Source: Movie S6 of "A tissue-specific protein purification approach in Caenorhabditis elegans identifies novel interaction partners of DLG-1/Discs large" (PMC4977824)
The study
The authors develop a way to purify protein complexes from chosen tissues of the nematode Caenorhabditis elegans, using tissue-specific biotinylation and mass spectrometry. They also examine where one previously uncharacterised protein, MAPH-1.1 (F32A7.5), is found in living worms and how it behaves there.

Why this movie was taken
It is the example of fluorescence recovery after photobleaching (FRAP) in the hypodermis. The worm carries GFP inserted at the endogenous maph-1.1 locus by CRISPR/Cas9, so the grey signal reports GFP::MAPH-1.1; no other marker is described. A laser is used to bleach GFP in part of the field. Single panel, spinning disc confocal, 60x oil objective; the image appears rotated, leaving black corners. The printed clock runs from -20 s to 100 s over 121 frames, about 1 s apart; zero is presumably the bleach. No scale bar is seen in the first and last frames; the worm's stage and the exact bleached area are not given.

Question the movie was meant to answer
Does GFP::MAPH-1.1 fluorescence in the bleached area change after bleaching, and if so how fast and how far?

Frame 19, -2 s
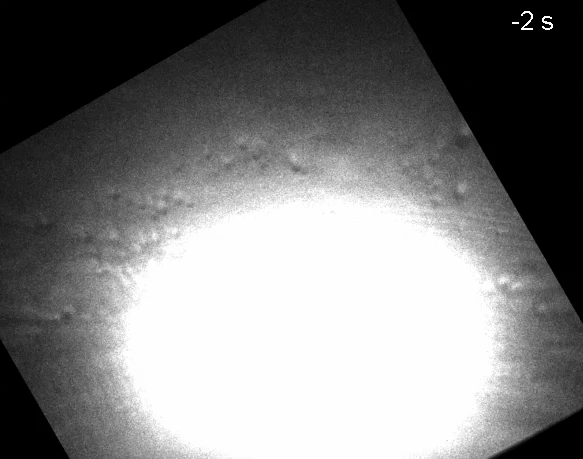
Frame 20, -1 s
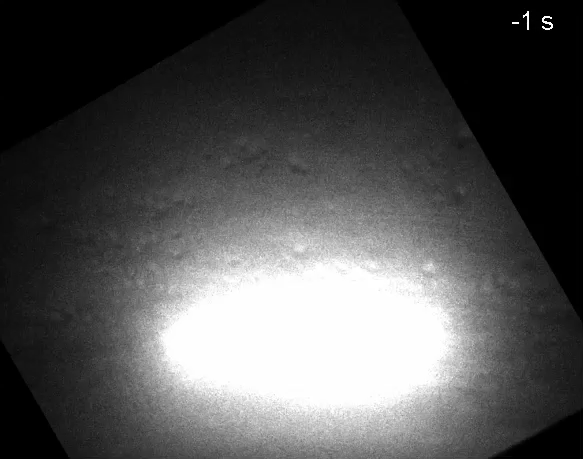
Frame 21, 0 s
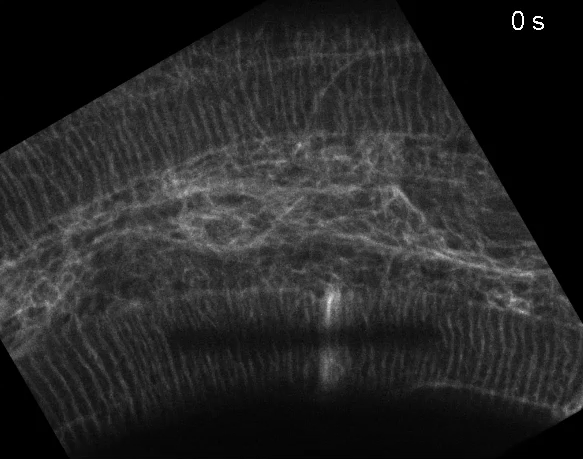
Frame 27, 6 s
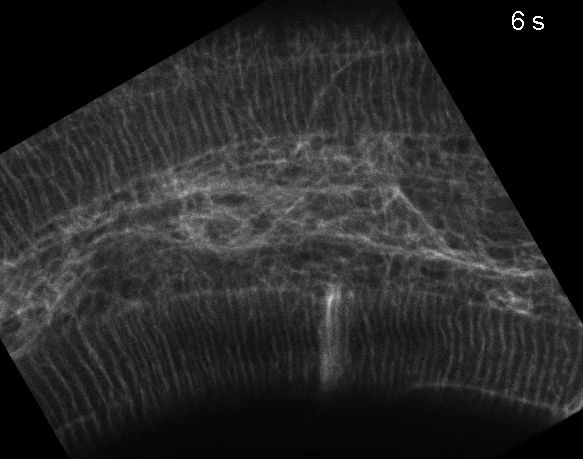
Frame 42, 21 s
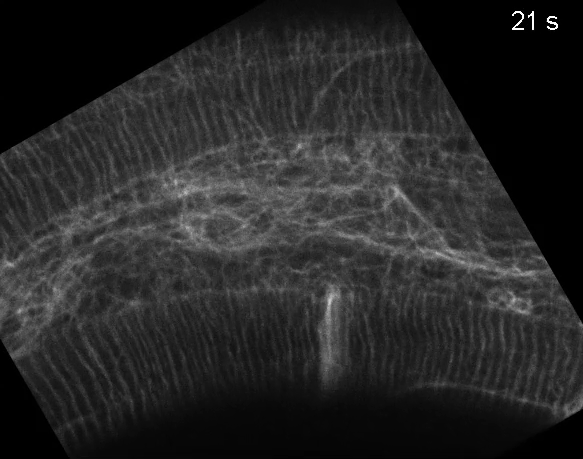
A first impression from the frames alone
MAPH-1.1 redistributes mainly along the circumferential lines and hardly between them. Seen: the band crosses many lines with sharp contrast at clock 0 s. Its long edges blur within 1-3 s and the same lines dim on both sides as the centre brightens, while unbleached lines beyond the band's ends barely dim. Known: hyp7 is a syncytium, so a protein free in open cytoplasm should mix in both directions. Inference: MAPH-1.1 slides or repeatedly unbinds and rebinds along its own filaments, or the thin cytoplasm over muscle is split into circumferential lanes. The second option would make this a property of the tissue rather than of the protein. The background does not anticipate it. One caveat is geometry: the band is narrow along the lines and long across them, so its ends contribute little to recovery at the centre. The comparison must be made at the edges themselves.

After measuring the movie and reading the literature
Microtubule protein refills lengthwise; sideways spread is uneven
In one living worm's skin, a bleached patch of a microtubule-binding protein refills at first from unbleached parts of the same hoop-shaped lines; sideways spread between lines was undetectable at one end of the patch but clear at the other, so the claim that it hardly crosses lines held at 1 of 2 ends.

What cannot be settled comes first. This is one bleach in one worm. The cause is untested: there is no soluble GFP, no membrane marker and no rotated bleach. The available test, comparing the band's two ends, supports "hardly between lines" at one end and contradicts it at the other.

The lengthwise half is solid for this bleach. The core rises from 0.45 to 0.64 at 10 s and 0.67 at 20 s while the same columns dim above and below, in 3 of 3 flank blocks. The summed deficit per column, which does not depend on background, changes by only 1% in the centre and 7% on the right over 10 s. Early refilling is mostly rearrangement of protein already in those columns. The inference is that a 6 s half-time and 0.724 plateau need not measure unbinding or an immobile fraction for a bleach of this shape. The upper long edge blurs in 4 of 4 blocks.

The sideways half is mixed. The right end stays about 4-5 px wide for 21 s, where isotropic spread would give about 28 px; the bootstrapped cross-line value is 0.0 px^2/s (-0.9 to 1.2). This holds for backgrounds of 0-12 grey levels, and the dark level is 6-8, but assumed haze of 16-24 levels would allow slow spread. The left end widens from 9 to 22 px; tilt alone gives about 10. Its bootstrapped value is 10.6 (7.9-13.5).

Other measurements also count against a simple rule. The lower long edge blurs slowly where it can be fitted, more slowly than the left end. Whole-field fits barely prefer anisotropy, and an isotropic model with a slow pool does as well. Valleys between lines dim with the lines.

So I keep a narrow claim: early recovery runs along the lines, and cross-line exchange is uneven, undetectable at 1 of 2 ends. Rebinding or sliding on bundles is a reasonable cause, but a local tissue boundary near the right end explains that end as well.

The source plots only an averaged curve; Fig. 7, Fig. S6, the Results and Methods say nothing on direction. The other movie opened has no bleach. The nearest opened paper reports FRAP of MID1 refilling axons along microtubules from both sides, by motors; fast tau recovery is also known. No directional FRAP in hyp7 turned up, which is weak evidence of absence.

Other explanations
1. Local tissue boundary or lanes: something near x~441 blocks exchange. For: that edge neither moves nor widens while bins inside it refill evenly (0.78-0.83 inside, 0.94 outside at 15-21 s). Against: no such step at the left end. Untested: no membrane or soluble marker. About 25%.
2. Isotropic mobile pool plus a slow or immobile pool. For: fits as well overall and accommodates the left end. Against: predicts 0.88-0.90 just outside the right end; observed 0.915-0.938. About 20%.
3. Geometry or ratio artefact (narrow band, tilt, haze, display background). Geometry and tilt were simulated and do not give the right-end result; a hidden background of 16-24 grey levels would allow slow spread there, still below the isotropic prediction. About 15%.
4. Directed transport along lines: no moving front was seen in ratio maps or profiles, but this was not tested quantitatively. Upper and lower edges do differ. Under 5%.

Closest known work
Nearest, opened at passages: PMC2568803. By FRAP, GFP-MID1, a microtubule-associated protein, refills bleached axons from both sides along microtubules (60-120 s), by motor-dependent transport. Same: recovery along microtubule tracks. Differs: other protein, cultured cells, active transport, no along-versus-across comparison in the passages read.
PMC13619133, opened at passages: GFP-tau FRAP, recovery time 4.6 s in axons; 1D geometry noted as constraining.
PMC4977824 (source), opened: same movie, average curve only.
PMC7755398, opened at passages: the same endogenous GFP::MAPH-1.1 marks ordered circumferential bundles over muscle; FRAP search terms gave no MAPH-1.1 FRAP.
PMC4608005 and PMC10010689, opened at passages: bundle array; furrows and aligned cytoskeleton. No mobility measurement found.
PMC9536589, opened at passages: FRAP theory for filaments, method only.
Left as new: in one worm, lengthwise redistribution with near-conserved deficit, and unequal cross-line exchange at the two band ends.

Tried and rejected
Global two-coefficient fits and two-pool fits: do not separate the models. Centre-region D_across: its synthetic control failed (true 4 returned as 12.6). Box-blur y fits: degenerate after about 6 s. Long-edge erf widths: unreliable after about 6 s for the upper edge, and 2 of 4 lower blocks throughout. Line spacing by fft: unstable. Physical units withheld: no scale bar, and 110 nm/px is stated for another setup. No searches remained to look for the paper's ensconsin reference; an earlier search did not return it.

